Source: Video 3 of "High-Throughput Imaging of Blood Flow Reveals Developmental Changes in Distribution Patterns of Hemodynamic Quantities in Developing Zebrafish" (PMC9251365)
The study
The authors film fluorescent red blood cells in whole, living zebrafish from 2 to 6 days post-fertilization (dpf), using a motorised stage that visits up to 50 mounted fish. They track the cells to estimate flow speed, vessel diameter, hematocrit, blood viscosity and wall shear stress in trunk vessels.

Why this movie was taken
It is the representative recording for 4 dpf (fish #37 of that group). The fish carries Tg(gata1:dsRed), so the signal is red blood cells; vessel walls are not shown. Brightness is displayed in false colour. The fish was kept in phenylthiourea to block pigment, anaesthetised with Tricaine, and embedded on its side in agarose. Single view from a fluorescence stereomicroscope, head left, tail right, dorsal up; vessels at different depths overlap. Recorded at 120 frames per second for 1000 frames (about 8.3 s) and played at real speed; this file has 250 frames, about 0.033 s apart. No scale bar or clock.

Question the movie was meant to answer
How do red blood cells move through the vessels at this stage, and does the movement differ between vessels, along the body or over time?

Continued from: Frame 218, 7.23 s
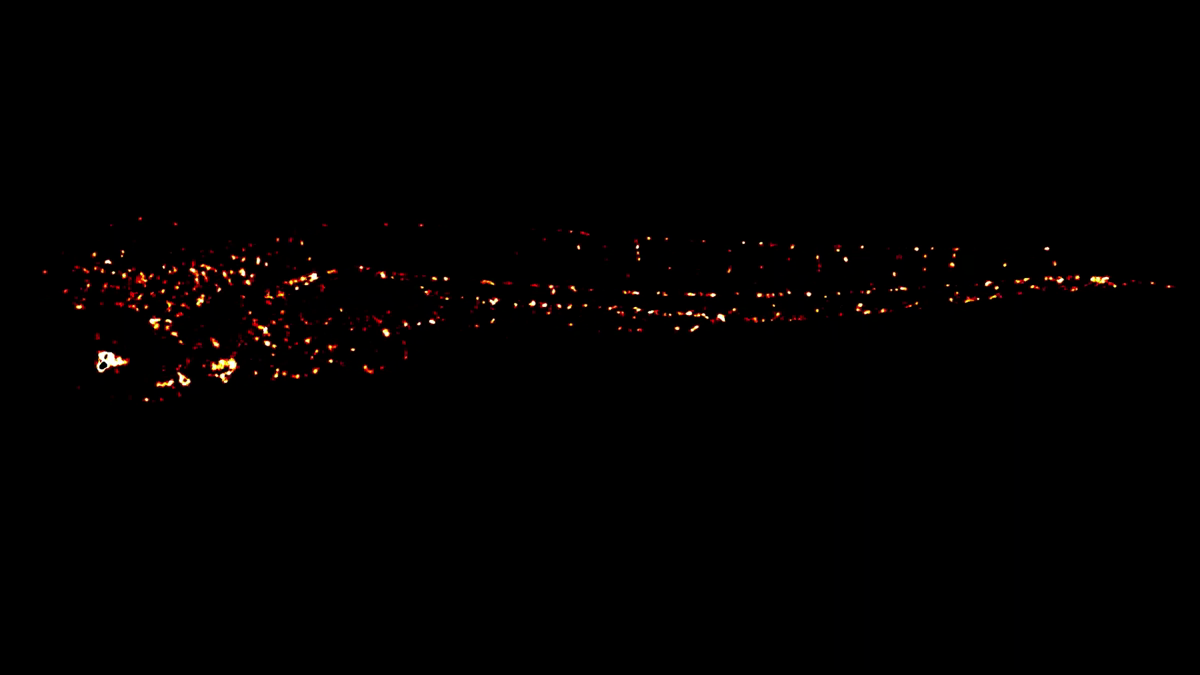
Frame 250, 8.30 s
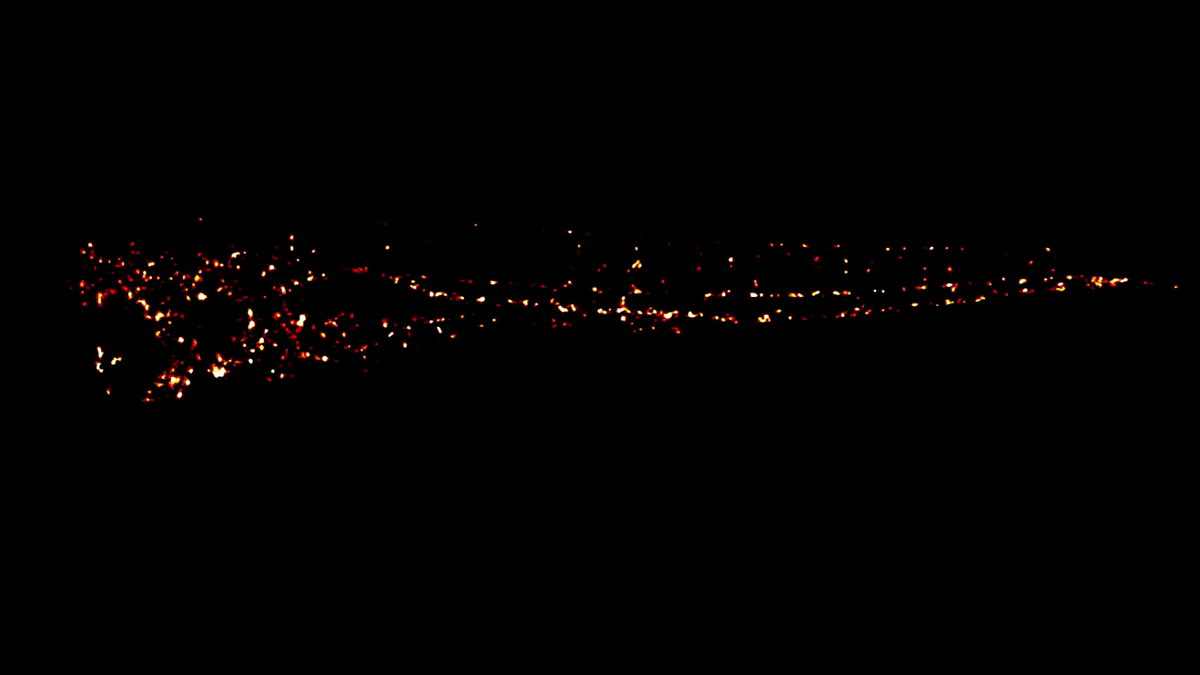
The heart ends the recording still beating at about 0.27 s per beat, and this stroke helps show where ejected blood waits. The atrium fills from a ring to a nearly solid pool by 8.10 s and empties into the ventricle by 8.17 s; ejection begins by 8.23 s. By 8.27 s red cells gather headward of the filled ventricle's position, then spread as the atrium refills at 8.30 s. At matching stages before this stroke, such a cluster thins out before the ventricle refills. This fits storage and run-off through the elastic bulbus arteriosus.

The hyaloid loop in the eye has lost most of its red cells since 7.23 s without cycling with the beat, probably reflecting uneven cell supply. A faint streak in the anterior aorta at 8.30 s fits post-ejection acceleration, and trunk aortic cells have just doubled their step. Mid-tail aortic cells slow to about a quarter of a cell length per frame while the ventricle is full and have only begun to quicken by 8.27 s. The aortic pulse thus remains largest near the heart and arrives in the tail smaller and slightly late, with no visible trend over the recording.

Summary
The 4-dpf circulation is driven by a two-step heart whose pulse shrinks along the aorta but reaches the tail. Red cells fill the probable atrium over somewhat more than 0.1 s, pass to the ventricle within one or two frames, pause briefly, then leave headward. The ventricle fills 31 times at a mean period of 0.27 s (3.7 beats per second, 222 per minute) with no slowing. Ventricular filling is caught at 0.03–0.10, 1.40–1.43 and 8.17 s, and atrial filling at 0.00, 0.20–0.27, 2.97 and 5.93 s. Venous cells gather behind the full ventricle and enter after ejection, as at 5.83 s. Ejected cells probably linger in the bulbus arteriosus (7.23, 8.27 s). Aortic cells then advance about three body segments per beat in the anterior trunk, about half a segment (three to four cell lengths) in the mid-tail and one to two cell lengths near the tail tip. The vein returns cells headward, slowly and nearly evenly.

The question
Movement differs clearly between vessels and along the body, and hardly at all over time. The aorta runs tailward and the axial vein headward along their whole length. Averaged over all beats, aortic speed swings about 3.2-fold in the anterior trunk, 2.1- to 2.3-fold in the mid-tail and 1.4-fold near the tip, while mean speed falls about 16-fold. Peak flow comes about 0.11 s after the ventricle is fullest in the anterior aorta, 0.03 s later in the mid-tail and 0.07 s later near the tip. The vein slows toward the tail too, from about a quarter of the anterior aorta's mean speed, and shows a weak pulse (about 1.3-fold) only toward the heart. Four well-resolved intersegmental vessels carry cells dorsally, as arteries, and quicken 1.4- to 2.8-fold with the beat; most others carry cells ventrally, generally more slowly and evenly. First and second halves of the recording match within about 10%. Without a scale bar, absolute speeds are not given, and sampling at 30 frames per second may clip the fastest anterior peaks.

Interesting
First, the aorta loses nearly half its cell speed over a few segments in the mid-trunk, then slows gradually toward the tail. Blood leaving through intersegmental and gut branches probably explains it, though a change in vessel width would also count. I am sure of the slowing, unsure of the cause. Vessel-wall imaging with kdrl:GFP would give diameters and flow. Ventricular load, by contrast, is steady: the area of the filled red-cell pool varies by only about 6% between beats, although saturation hides differences in density.

Second, venous return appears gated by the beat, with cells held back until the ventricle ejects (5.83, 7.23 s). The trunk vein nearest the heart agrees: it is fastest about 0.11 s after the ventricle is fullest, as the atrium refills. Atrial contraction may block inflow, and atrial relaxation or ventricular shortening may draw blood in. I am fairly sure of the timing. High-speed light-sheet imaging of the walls and inflow would test the cause.

Third, a small loop of cells in the eye probably marks the hyaloid vessels, which embrace the lens as a basket by 5 dpf (PMC2169232). Its cell content changes several-fold without following the beat (7.23 versus 8.30 s), suggesting uneven supply. I am fairly confident of the location and unsure of the cause; a vessel marker and longer recordings would test both.

